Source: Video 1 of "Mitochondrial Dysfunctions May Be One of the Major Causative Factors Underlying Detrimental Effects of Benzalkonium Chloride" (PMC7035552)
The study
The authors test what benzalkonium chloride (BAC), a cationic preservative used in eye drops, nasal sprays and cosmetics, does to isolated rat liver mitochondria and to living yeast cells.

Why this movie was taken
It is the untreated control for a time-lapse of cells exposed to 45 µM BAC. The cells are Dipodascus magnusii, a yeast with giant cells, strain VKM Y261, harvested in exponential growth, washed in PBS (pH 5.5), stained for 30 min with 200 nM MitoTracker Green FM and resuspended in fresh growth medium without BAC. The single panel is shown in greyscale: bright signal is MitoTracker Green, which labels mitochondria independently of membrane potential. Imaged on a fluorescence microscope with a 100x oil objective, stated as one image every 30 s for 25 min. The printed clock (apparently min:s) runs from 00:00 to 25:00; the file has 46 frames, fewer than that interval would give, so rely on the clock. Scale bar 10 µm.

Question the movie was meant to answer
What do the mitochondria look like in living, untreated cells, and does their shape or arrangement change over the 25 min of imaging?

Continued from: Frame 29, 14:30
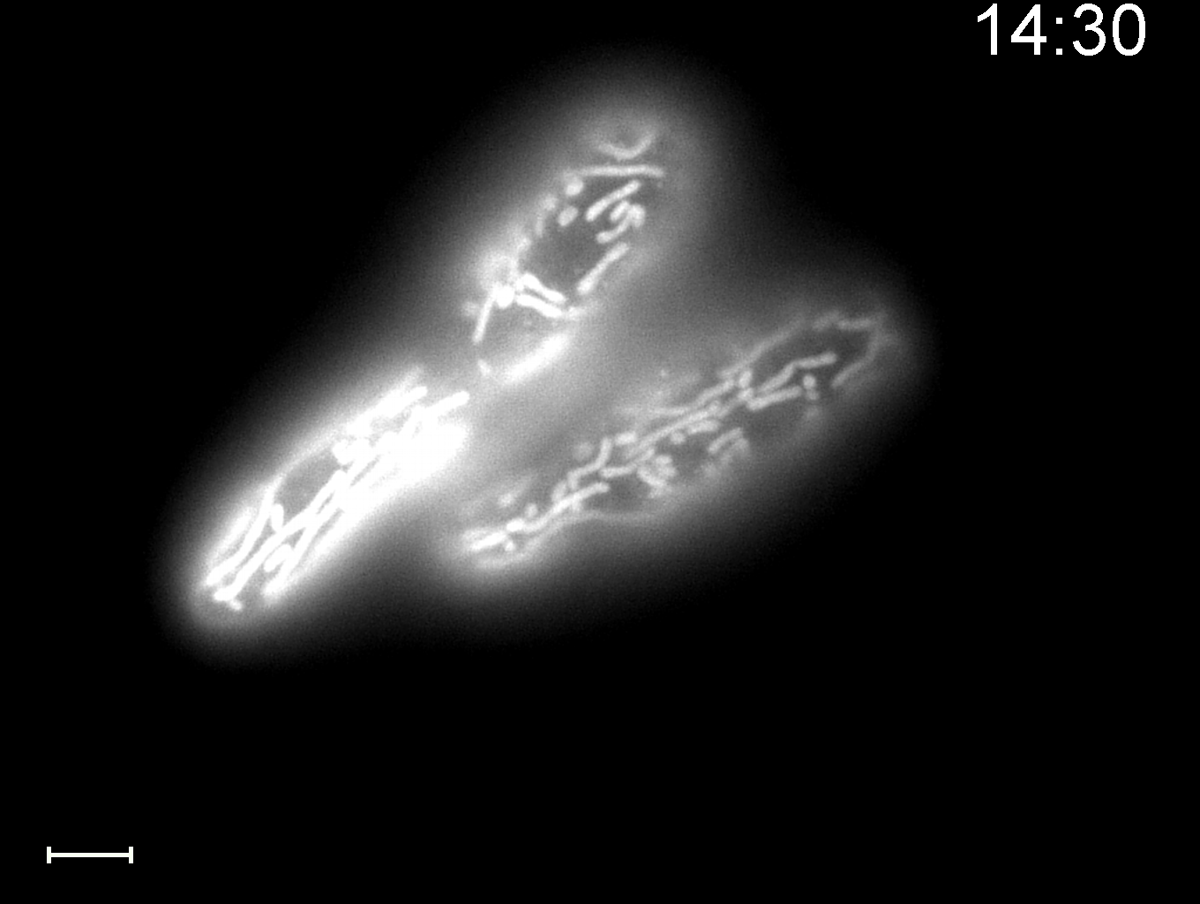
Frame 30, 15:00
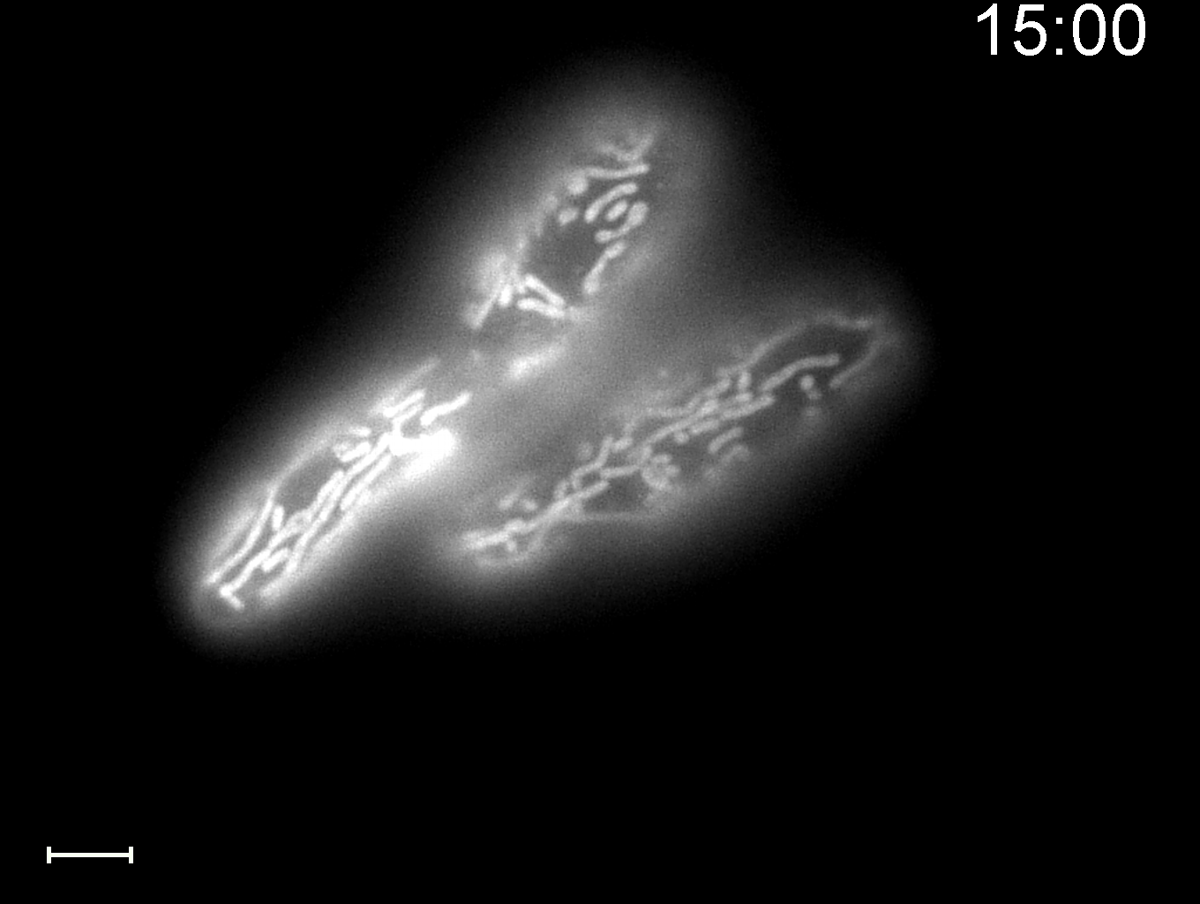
The mitochondria near the shared end of the filament-rich cell are still separate, elongated units. With the glare gone, short rods, an isolated rod pointing toward the partner, and a branched-looking contact beside a bright mass can be made out, and the long filaments behind them persist. The merged appearance at 14:30 was therefore mostly saturation, not massive fusion or swelling. Brightness fell in all three cells within 30 s, which supports an exposure or display change rather than a biological one. The branch could be a true junction or crossing rods, and the remaining mass is probably crowded mitochondria partly out of focus.

In the partner cell, the paired rods keep their V, with the same pair of ends close together. That arrangement has now lasted about three minutes, which keeps a tether at those ends plausible. A straight rod bordering the mitochondria-free space bends and looks uneven in width, but no cut is resolved.

The separate cell's axial tubules shift slightly and stay long, so the control still shows flexing without general fragmentation.

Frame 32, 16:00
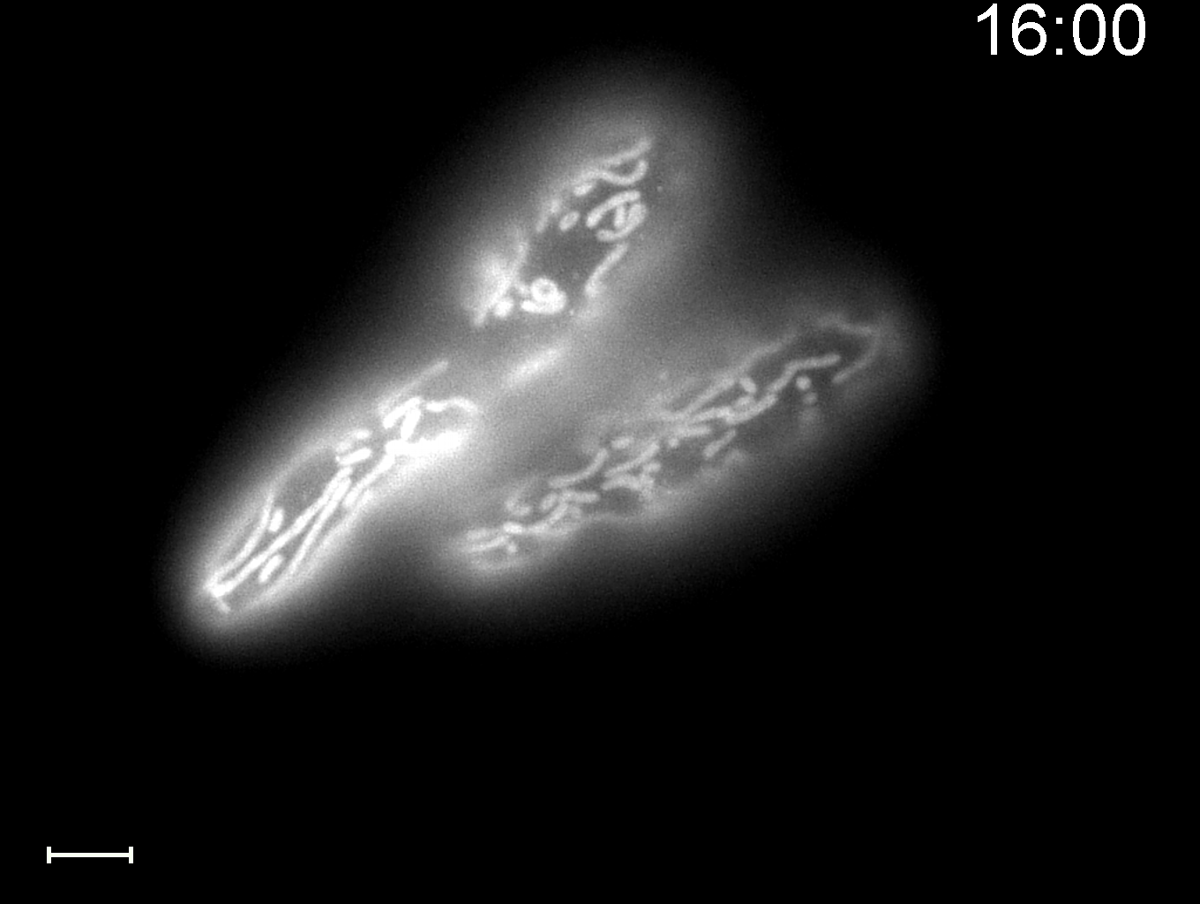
The mitochondria now change shape abruptly in one place and lose visible continuity in another. In the partner cell, the paired rods stay side by side through 15:30, but by 16:00 a small ring lies against a short rod in their place. One rod probably curled up while staying close to its mate. A coil, a closed loop and a dented or cup-shaped mitochondrion would all look like this: in uncoupled mammalian cells, most ring-like mitochondria proved to be indented bodies without a through hole (PMC5762872). The dim centre therefore does not settle its structure. The bordering rod that looked uneven at 15:00 is now smooth and unbroken, so that was not a cut in progress.

In the separate cell, the long axial strand in the half nearer the filament-rich cell appears as shorter, staggered pieces from 15:30. This is the best hint of fission so far, but strands dipping out of focus could also explain it, and long tubules persist in the other half.

In the filament-rich cell, the isolated rod gives way to a strand arching from the rod cluster toward the shared end, another open loop, while the long filaments persist.

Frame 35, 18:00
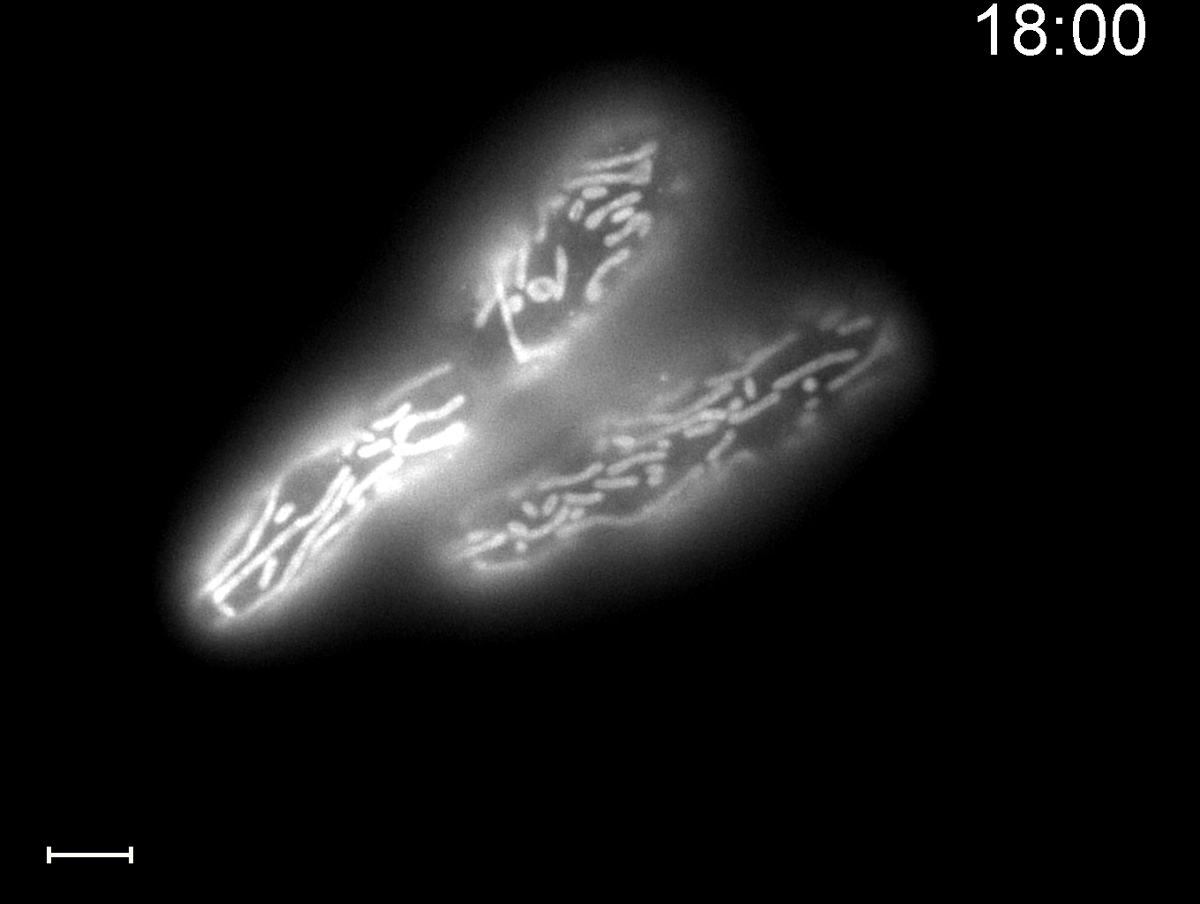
The mitochondria keep moving, and in the separate cell the evidence for fission grows stronger. That cell's half nearer the filament-rich cell still shows short, blunt-ended rods at 18:00, when all three cells are sharply focused. Blur alone now explains the lost continuity less well, although no cut is resolved and a different optical slice may contribute. Long tubules persist along its edge and in its other half, so the fragmentation is at most partial.

In the partner cell, a blurred strand near the shared end is replaced between 16:30 and 17:30 by a long, bent one whose straight arm reaches the ring cluster. It was probably drawn along a cytoskeletal track, or tilted into focus. A dim-centred ring is seen at 16:30 and again at 18:00, when it looks larger and thinner-walled and a neighbouring rod stands upright. At 17:30 the cluster is too blurred to show a centre, so the ring probably lasted, but its continuity and structure are not certain.

The filament-rich cell's open loop straightens by 16:30, and its mitochondria near the shared end become fork-like by 18:00. Its long filaments persist.

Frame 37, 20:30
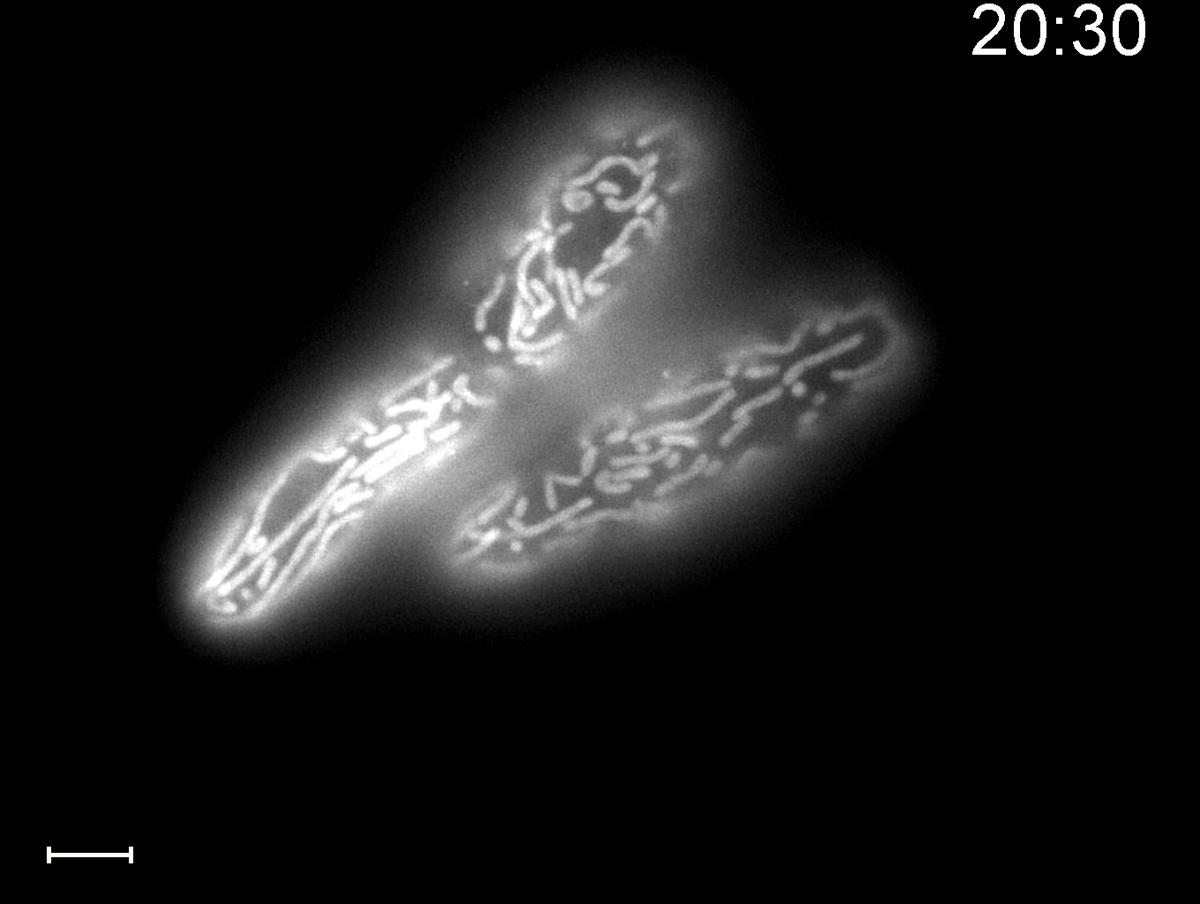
The mitochondria look reorganised while staying mostly tubular, but a clock skip limits what this shows. In the partner cell, the small ring opens into hooked pieces by 18:30, so it was more likely a coil than a stable closed loop. The clock then jumps to 20:30, and all three cells return sharper and slightly shifted, so the optical slice has probably changed. Individual mitochondria cannot be followed across those two minutes. By then, long winding strands and paired rods fill the half nearer the shared end, and curved tubules take the place of most of the stacked short rods at the other end. They may have grown by fusion or moved in, but many may simply have been out of focus before. One round, dim-centred body there, about 3 µm across, could be a coil, a cup-shaped mitochondrion or a locally swollen one.

The separate cell again shows a long strand and a zigzag tubule where short rods lay at 18:00. The case for fission there is therefore weakened: rods may have fused, or a different slice may be in focus.

The filament-rich cell's mitochondria near the shared end, partly hidden by glare at 18:30, resolve into rods and branched-looking contacts; its long filaments persist. There is still no progressive fragmentation.

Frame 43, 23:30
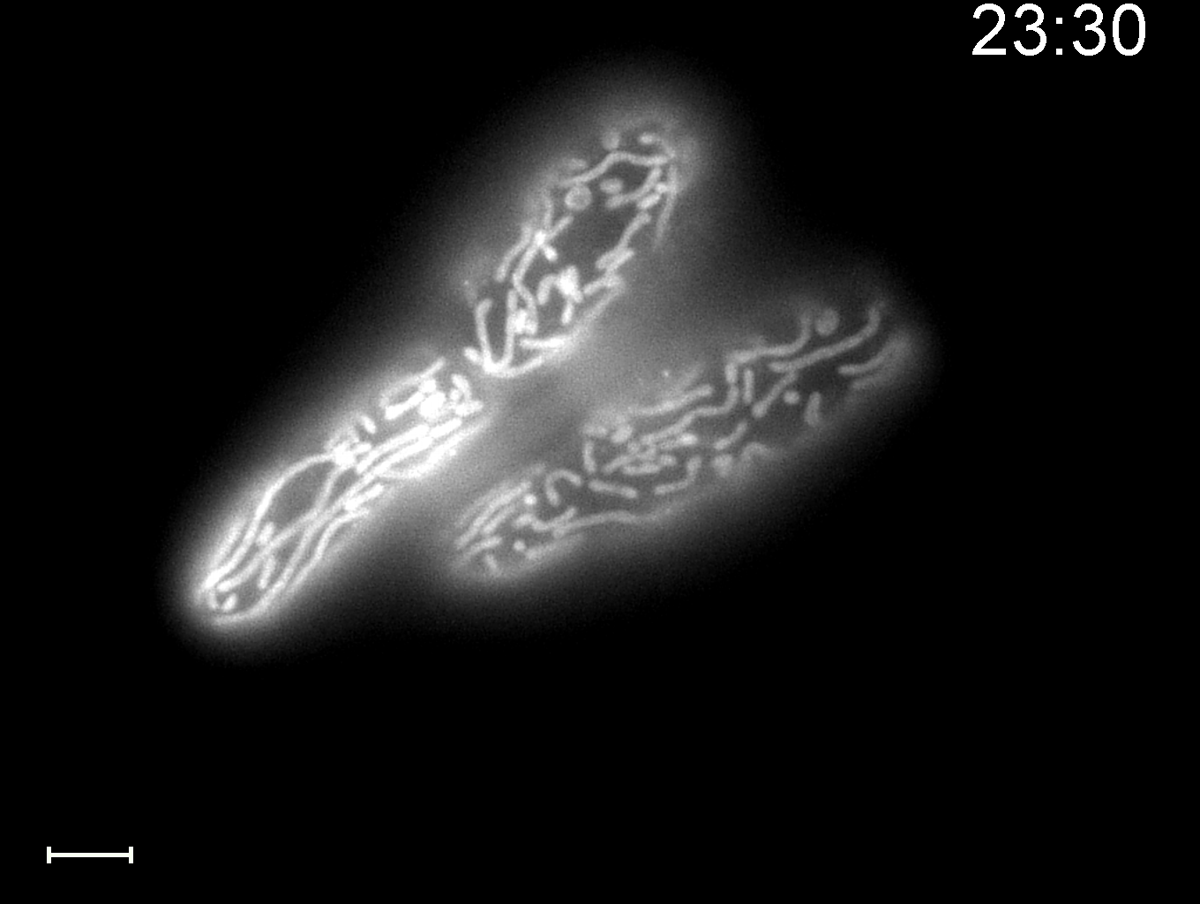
The mitochondria keep bending and changing contacts, most actively near the shared end. In the partner cell, the paired rods cross by 21:30, look branched at 22:00, arch by 22:30 and become a bright, tangled cluster by 23:30, so the 21:30–22:00 junction was probably rods crossing. Beside them, a strand along the cell's edge meets another at the shared end, forming a continuous-looking V between 23:00 and 23:30. End-to-end fusion is possible, but contact or overlap would look alike. The round, dim-centred body keeps its place and its width of about 3 µm for three minutes, outlasting the earlier coil; a closed ring, a cup or one swollen mitochondrion remains possible, but it is not enlarging.

In the filament-rich cell, a bent strand near the shared end opens into a wide hook at 22:00, then folds up by 23:00–23:30 beside a compact cluster of rods, while the long filaments persist.

The separate cell's zigzag relaxes into an arch, and short rods coexist with long tubules. A round body is seen at a tubule's tip near its far end at 21:30–22:00, looks elongated at 22:30 and is round again from 23:00. Switching shape so quickly suggests a curled or flattened mitochondrion turning in and out of view. Isolated round forms therefore occur without BAC, but without general fragmentation.

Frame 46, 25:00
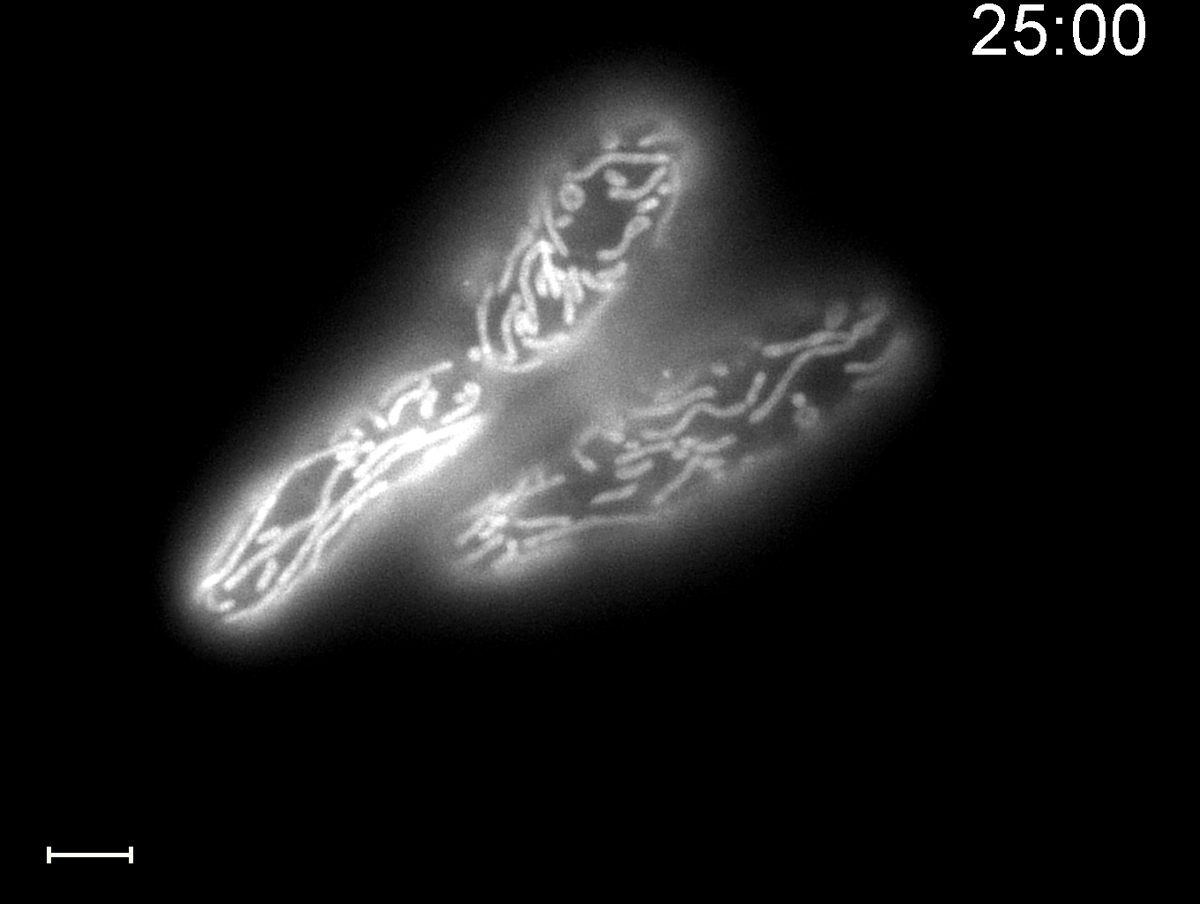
The mitochondria end the 25 minutes still moving and mostly tubular. In the partner cell, the V at the shared end holds until 24:30, but by 25:00 its inner arm stands apart while the edge strand still curves into the end arc, so the continuous-looking junction I noted was more likely contact than fusion. The tangled cluster spreads into a fan of distinct rods, and the round, dim-centred body keeps its size, about 3 µm.

In the separate cell, a short rod in the far half gives way by 24:00 to a round form, similar in size, whose dim centre is clearest at 25:00. The rod probably curled up, though a turn into view is possible. Long tubules remain among short rods.

In the filament-rich cell, the compact cluster loosens into distinct rods while the neighbouring hook curls into a C by 24:30 and looks more compact at 25:00, beside persistent long filaments.

The tubules in all three cells are about as thick as at the start, roughly 1 µm. Staining and illumination therefore caused no progressive fragmentation or general swelling in these three cells. Fusion and fission may have balanced, but one focal plane cannot confirm either.

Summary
In yeasts generally, fusion, fission and cytoskeletal transport shape the mitochondria. Here the mitochondria of three *Dipodascus* cells moved, bent and changed contacts throughout but stayed mostly tubular. At 00:00 the separate cell held winding tubules, the filament-rich cell long axial filaments, and its end-to-end partner mainly short rods. The filament-rich cell kept its long filaments to 25:00, while rods near the shared end formed passing loops (05:30, 10:30–13:00). The partner's paired rods flexed and pivoted in place until about 15:30, from 12:00 as a V closest at one end; by 16:00 a small ring lay there, opening by 18:30. After a clock gap and a change of focus, longer winding strands filled that half at 20:30, so whether they formed or came into view is unknown. The separate cell showed short rods at 18:00 but longer strands again from 20:30, so any fragmentation was partial and not progressive. Several apparent losses returned with focus (07:30, 13:30), and the 14:30 brightening was mostly an exposure or display change. No individual fusion or fission event was resolved.

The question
The mitochondria of these untreated cells are mostly elongated tubules and rods, about 1 µm thick in the image at both 00:00 and 25:00, with a few small rings or round bodies. Their positions, curvature and contacts change continually, but they show no general swelling or progressive fragmentation over 25 min. Comparing 00:00, 07:30, 18:00 and 25:00 shows this: the filament-rich cell keeps its filaments, the partner shows longer tubules at the end than at the start, perhaps in a different slice, and the separate cell's short rods at 18:00 do not spread. This matches earlier work on this species, in which the reticulum of control cells stayed intact (PMC7830518). The movie answers clearly for overall shape in these three cells, but only partly for connectivity and the fusion–fission balance, because focus varies and the clock skips. Separate rods in one slice need not be separate mitochondria: the study's 3D reconstruction of another untreated cell shows a branching lattice. Contrast appears to be rescaled frame by frame, so brightness cannot report bleaching. The movie cannot report membrane potential or predict the response to BAC.

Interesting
1. The two abutting cells, probably sisters, begin with different mitochondria: long filaments in one, short rods in the other. Cell age, cell cycle or fusion–fission balance could differ. I am confident of the difference in this focal plane, not of its cause. Z-stacks through division, with cell-wall and nuclear stains, would test it.

2. The partner's rods stay paired for about 15 minutes while bending and pivoting, and from 12:00 to 15:30 the same two ends stay closest. This could mean tethering to each other, the cortex or an organelle. Confidence is moderate, since crowding could also hold them. Labelling the cortex, ER and vacuoles, disrupting actin or microtubules separately, and electron tomography would help.

3. Small round forms occur without BAC: one ring opens after about two and a half minutes, while a dim-centred body about 3 µm across in the partner persists from 20:30 to 25:00 without growing. They may be curled tubules, closed loops, or swollen or cup-shaped mitochondria; in uncoupled mammalian cells most ring-like mitochondria were indented bodies without a hole (PMC5762872). Confidence is high that round forms occur, low on their structure. Super-resolution z-stacks, photoactivated matrix markers and a potential-sensitive dye would distinguish these.

